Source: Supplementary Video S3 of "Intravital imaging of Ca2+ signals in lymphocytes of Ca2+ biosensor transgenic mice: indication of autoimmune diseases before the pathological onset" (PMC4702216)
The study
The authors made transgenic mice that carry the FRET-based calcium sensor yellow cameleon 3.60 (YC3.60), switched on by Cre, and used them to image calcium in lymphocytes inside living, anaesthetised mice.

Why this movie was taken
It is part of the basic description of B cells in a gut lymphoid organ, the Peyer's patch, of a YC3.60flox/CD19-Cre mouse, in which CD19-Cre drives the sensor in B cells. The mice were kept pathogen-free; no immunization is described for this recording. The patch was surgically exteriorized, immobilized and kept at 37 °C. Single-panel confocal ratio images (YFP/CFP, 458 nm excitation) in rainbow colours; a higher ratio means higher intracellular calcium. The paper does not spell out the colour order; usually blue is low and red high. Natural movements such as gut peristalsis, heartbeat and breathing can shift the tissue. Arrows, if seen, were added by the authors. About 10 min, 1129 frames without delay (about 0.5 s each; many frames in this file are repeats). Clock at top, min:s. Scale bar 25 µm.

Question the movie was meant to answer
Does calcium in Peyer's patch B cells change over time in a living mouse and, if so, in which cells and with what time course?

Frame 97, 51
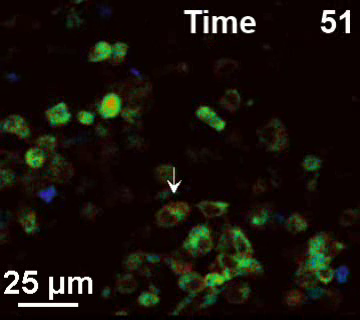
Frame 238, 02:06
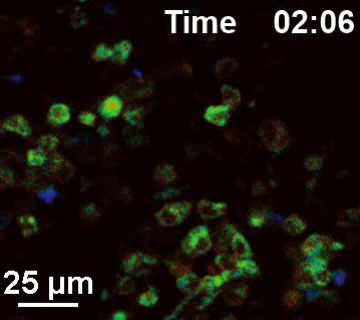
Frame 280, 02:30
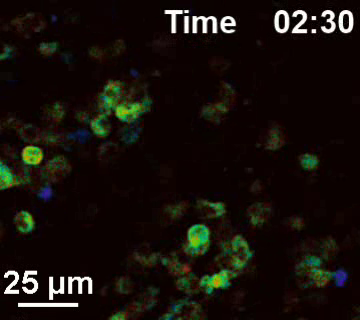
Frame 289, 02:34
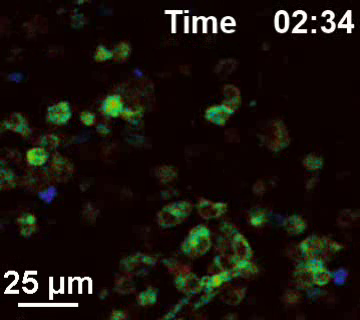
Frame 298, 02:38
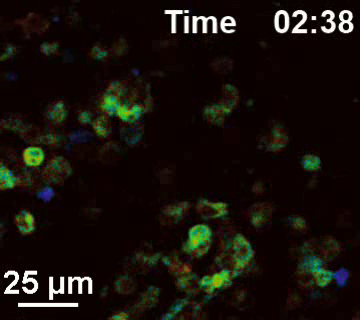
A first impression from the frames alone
One B cell fires four calcium pulses in about 2.5 min, is silent for over six minutes, then fires once more. Seen: pulses at about 0:25, 0:48, 1:57, 2:44 and 9:29, each filling the cell and ending within seconds while neighbours stay level. The cell stays identifiable through most of the silent period, so the gap is not simply loss from view. Inference: this B cell switches between a bursting and a silent state. The cause could be intermittent receptor engagement, a passing unlabelled partner, slow store refilling or inactivation, or an effect of the start of imaging. The last pulse is slightly lower and shorter than the first strong ones.

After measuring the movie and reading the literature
One gut B cell pulses repeatedly, then rests
One B-lineage cell in a live mouse's gut lymphoid patch showed four brief calcium pulses in under three minutes, none detectable for nearly seven minutes, then one more, and the authors' own figure plots a trace with these five pulses.

Three tests that a two-state claim needs could not be run here: separate CFP and YFP traces, imaging of partners, and interval statistics over many cells. What follows concerns one cell in one movie.

An oval B-lineage cell at the edge of a packed group in the Peyer's patch was said to fire four calcium pulses, fall silent for over six minutes, and fire once more. The pixels bear this out. After local tracking, its colour signal crosses 5 SD exactly five times, peaking at 24.6, 48.2, 117.8, 164.9 and 568.7 s, each about 3-6 s wide at half height. Reddening spreads through the cytoplasm. Between 170 and 565 s the cell stays in view and nothing exceeds 3.2 SD; smoothed, the largest bump is about a fifth of the weakest pulse. A lower neighbour is flat at all five times but pulses at 391 s, so a pulse inside the gap would be found. Small pulses are not excluded.

Artefacts do not explain it. The tissue jumps at about 149-152 s and the cell is dim near 158 s, but it does not redden then, and pulse four follows once focus returns. Consecutive kept frames are never identical.

The step to a bursting and a silent state is undecided. Among five randomly placed pulses, a gap this long has P about 0.02, as does finding four in the first 165 s; interval variability gives P=0.08 and four in such a window P=0.15. The cell was chosen for looking clustered, which flatters all of these. Elsewhere in the field, three of six listed events are early (P=0.21), but that list is incomplete because the search missed three of the target's five pulses.

The paper already plots it. Figure 3b's green trace matches five of five pulse times, and the authors arrow the cell in the movie. One other trace, the blue one, did not map cleanly onto one cell in my search. They call these signals 'sporadic and short' and suggest microbial stimuli. I found no discussion of the gap in what I read. Their spleen, marrow and CD22-deficient plots also show repeated pulses in single cells, as do S6 and S8 pixels. Fluctuating calcium in germinal-centre B cells and spontaneous transients in T cells are published.

I judge the observation real, already plotted, and most likely ordinary sporadic firing. Cause is untested. Longer recordings of many cells would decide.

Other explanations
(1) A true switch between bursting and silent states (about 0.15). For: three of five nominal tests give P about 0.02. Against: 1 cell, 1 transition, post-hoc choice; other two tests P=0.08 and 0.15.
(2) Start-of-imaging effect, light or handling (about 0.1). For: four of five target pulses and three of six other-cell events fall in the first 165 s. Against: that three of six is expected with P=0.21; other cells fire at 285, 391 and 501 s; target fires again at 569 s. The event list is incomplete, so this test is weak.
(3) Motion or focus artefact (<0.03). For: a tissue jump at 149-158 s just precedes pulse four. Against: during the jump the cell dims without turning red; pulse four comes about 5 s later, in focus; sensor is ratiometric.
(4) Silence is only lost sensitivity through drift or bleaching (<0.05). For: bright pixel count falls slowly. Against: baseline stays measurable; pulse five reaches 7.8 SD.
(5) Passing unlabelled partner or antigen contact: untested; CD4 and PD-1 label is shown only as a still.

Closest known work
PMC4702216 (opened) is nearest: Fig. 3b plots these pulses. What is left is only the remark on clustering and the gap, from one cell.
PMC8060033 (opened at passages): B-cell TN-XXL mice; fluctuating calcium in germinal-centre B cells with serial follicular dendritic cell contacts. Same: repeated rises in one B cell in vivo. Differs: immunized lymph node, gradual rises linked to imaged contacts.
PMC5747518 (opened at passages): lymph-node T cells show spontaneous short and longer calcium transients without specific antigen. Same: sporadic transients at rest. Differs: T cells, tied to motility pauses.
PMC5159486 (search result only): YC3.60 mice applied to gut epithelium; not B cells.

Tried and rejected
A strict movie-wide search missed the target's known pulses, so its negatives were discarded. A looser search found only two of the target's five pulses (first and third) plus other cells; it cannot count events or show absence. A 0-68 s 'event' at (222,111) is probably a moving cell crossing fixed pixels (inference). The right neighbour fades, so its late trace is not used. The other-movie search missed the second pulses that Figs 2b and 4b plot. In S8 some peaks may be movement or saturation; the arrowed cell at (171,274) was checked by eye and blinks red repeatedly. Not possible here: split CFP and YFP traces, partner labels, receptor block, longer recording. Literature searches on B-cell or plasma-cell oscillation and Peyer's patch calcium gave no closer open paper; the source's reference 15 was not reached.

